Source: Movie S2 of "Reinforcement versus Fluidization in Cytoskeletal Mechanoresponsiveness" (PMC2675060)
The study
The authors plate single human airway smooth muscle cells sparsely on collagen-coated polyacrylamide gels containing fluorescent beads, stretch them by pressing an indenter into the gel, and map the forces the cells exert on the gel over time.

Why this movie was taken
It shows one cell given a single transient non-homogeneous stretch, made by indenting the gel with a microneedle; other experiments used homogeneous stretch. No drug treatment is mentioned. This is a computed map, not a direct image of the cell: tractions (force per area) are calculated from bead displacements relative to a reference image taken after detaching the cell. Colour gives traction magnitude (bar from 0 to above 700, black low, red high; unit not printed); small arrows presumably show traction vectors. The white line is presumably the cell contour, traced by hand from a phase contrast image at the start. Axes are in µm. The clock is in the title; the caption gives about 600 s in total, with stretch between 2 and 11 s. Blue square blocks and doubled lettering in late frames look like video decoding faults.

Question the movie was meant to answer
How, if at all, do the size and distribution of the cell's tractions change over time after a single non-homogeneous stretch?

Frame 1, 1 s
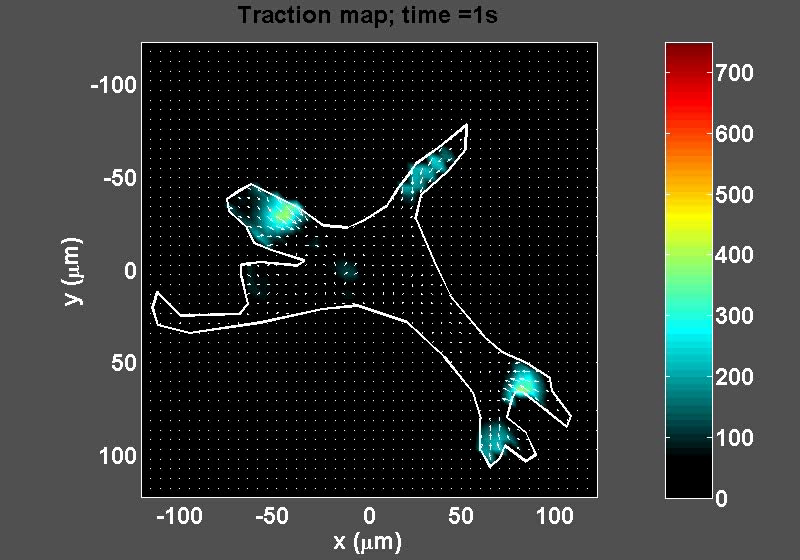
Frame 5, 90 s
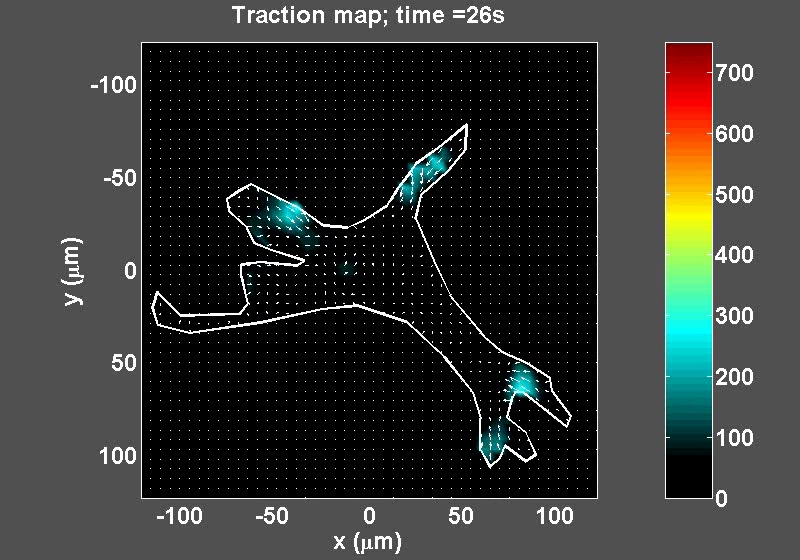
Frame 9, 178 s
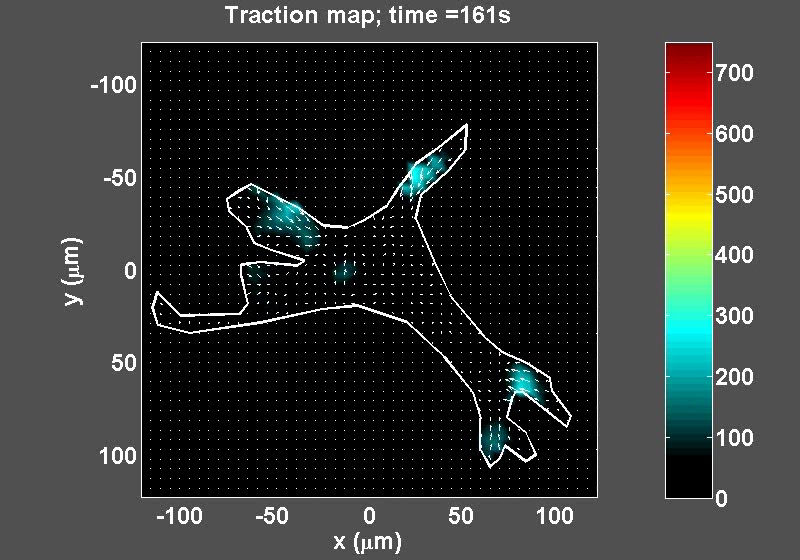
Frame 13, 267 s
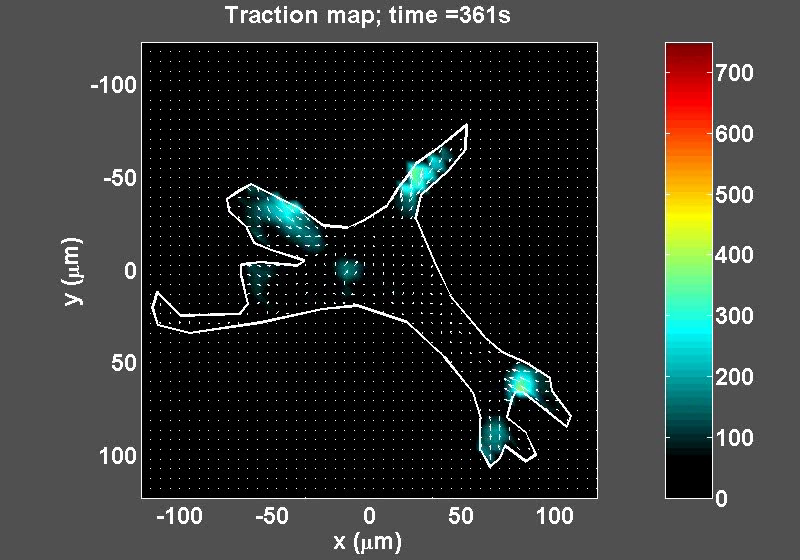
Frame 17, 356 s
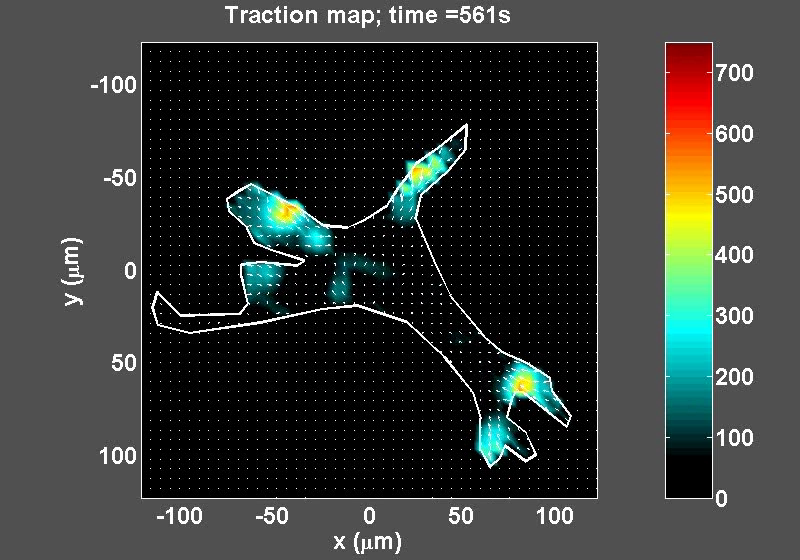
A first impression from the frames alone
One arm keeps its pull while the others fluidize. Seen: between the maps at 1 s and 12 s on the movie clock, the broad lobe and the stronger forked branch lose much of their traction, while the slender arm is almost unchanged and later peaks above its resting level. Inference: one transient indentation may fluidize some load paths and spare or reinforce others in the same cell. The arm may have been strained less, strained across its fibres or compressed, or its fibres may be more stable. The local strain and the indenter position are not shown, so uneven strain and intrinsic resistance cannot be separated.

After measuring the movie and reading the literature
One cell arm keeps pulling after a poke
In the one cell shown, a brief needle-made stretch of the gel cut the pull of three of its four strongly pulling arms by a third to a half, while the fourth, slender arm kept its pull; why is untested.

A cell on a soft gel pulls through several arms. After a brief stretch, airway smooth muscle cells usually lose much of their pull at once ('fluidize'), then regain it. The paper summarises needle-stretched cells with one whole-cell number. Here the question is whether the arms respond alike.

First, what is missing: the strain under each arm, the needle position for this cell and any repeat in another needle-stretched cell. No cause can be tested, and the count is one cell.

In that cell, 3 of 4 measurable arms fell between 1 and 12 s: the broad lobe to 0.46 of rest and the fork branches to 0.57 and 0.64. The slender arm stayed at 0.96. By summed magnitude it stayed apart in 8 of 8 maps to 161 s (0.86-1.00 against at most 0.74). The arm's pattern changes between maps, so it is not a stale video block. Low starting tension is not the reason, since the weaker fork branch began lower and still fell.

Some measurements go the other way. Counting only pixels above 150, the slender arm falls to 0.83. Net force read from the small arrows is noisy and gives 0.79 at 12 s and 0.52 to 1.05 later, which separates the arm from the lobe but not from the stronger branch. Four of four arms later overshoot; the slender arm only crosses rest earlier (261 s against 411 s).

In the homogeneous-stretch movie, a different cell, 3 of 3 arms fell to 0.14-0.17.

The geometry is suggestive. The force lost by the lobe points about 90 degrees from the slender arm's pull. Lobe and fork oppose each other, so their falls are not independent: this is closer to one axis lost and one kept. The paper's example needle field, read by eye, stretches the gel along that diagonal and squeezes it across, and the same group later found that compression does not fluidize a related cell. I therefore prefer, at 0.45, that the stretched load path broke down and the squeezed or unstrained arm was spared. But the placement in Fig 1 may not be this cell's, a vertical mirror reverses the prediction, and the arrow-read losses of lobe and fork match in direction but only half in size. Low strain or an intrinsically stable arm remain possible.

The paper does not report arm-by-arm responses in anything read. The nearest opened result is the stretch-versus-compression rule (PMC2917357); a 2011 paper on unequal traction responses in stretched vascular muscle cells, seen only as a citation, may be closer. The decisive test is strain along each arm against its traction ratio in more needle-stretched cells, then the needle moved round by 90 degrees.

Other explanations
1. The arm was strained too little, whatever the direction (0.27). For: the example field is strongly graded. Against: with the Fig 1h placement the fork, nearly the least displaced place, falls to 0.57-0.64.
2. The arm's fibres or adhesions are intrinsically more stable (0.14). Untested. For: it crosses rest earlier and overshoots more (2.49 against about 2.0). Against: 0 of 3 arms resisted in Movie S1, but that is another cell and probably a larger strain.
3. Calculation or registration artefact (0.08). Stale video excluded; bead offset and regularisation cannot be tested without bead data. Colour spills slightly over the fixed contour and arrow-read forces do not sum to zero (-4, 64 nN at 1 s).
4. Too little tension to break (0.03): the weaker fork branch began lower (41 against 57 nN) and still fell.
5. Prompt reinforcement cancelling fluidization (0.03): the arm is flat or slightly falling for about 200 s, then rises from 261 s.
Limit, not a rival: tractions of an isolated cell must balance, so lobe and fork falls are not independent. The effective count is nearer one axis lost and one kept than 3 of 4.

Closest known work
Nearest opened: PMC2917357 (passages). Same group and method, bladder smooth muscle: transient stretch fluidizes, transient compression does not. What is left as new is only that responses differ between arms within one cell after one needle stretch; the directional cause is not shown here.
PMC2675060 (source, opened): whole-cell moment only.
PMC6299284 (passages): fibroblast traction through stretch and release; the words searched gave no per-arm result. Its reference list names Nagayama, Adachi and Matsumoto 2011, 'Heterogeneous response of traction force at focal adhesions of vascular smooth muscle cells subjected to macroscopic stretch on a micropillar substrate'. By title this is closer on heterogeneity and may remove what is left as new; it was not opened. Mann 2012 (subcellular response on stretchable microposts) is likewise seen only as a citation.
PMC5780514 (passages): local stretch and compression by magnetic pillars with one example cell; no arm-by-arm fluidization in the passages read.
PMC3241701 (listing only): repeated strain aligns fibroblasts to the zero-strain direction; a slower process.

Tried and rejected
A first per-arm measurement used a wrong colour-bar zero and gave compressed ratios; a second run printed nothing; a check replaced both. Rejected explanations: stale compressed-video blocks, colour threshold, low starting tension. Arrow-based force vectors were tried and are too noisy to confirm sparing: they separate the slender arm from the lobe, not from the stronger branch. Frames 19 on were not used (decoding faults). 'Later peaks above its resting level' is true but shared by 4 of 4 arms. Figure files were not in the sandbox, so strain is by eye.

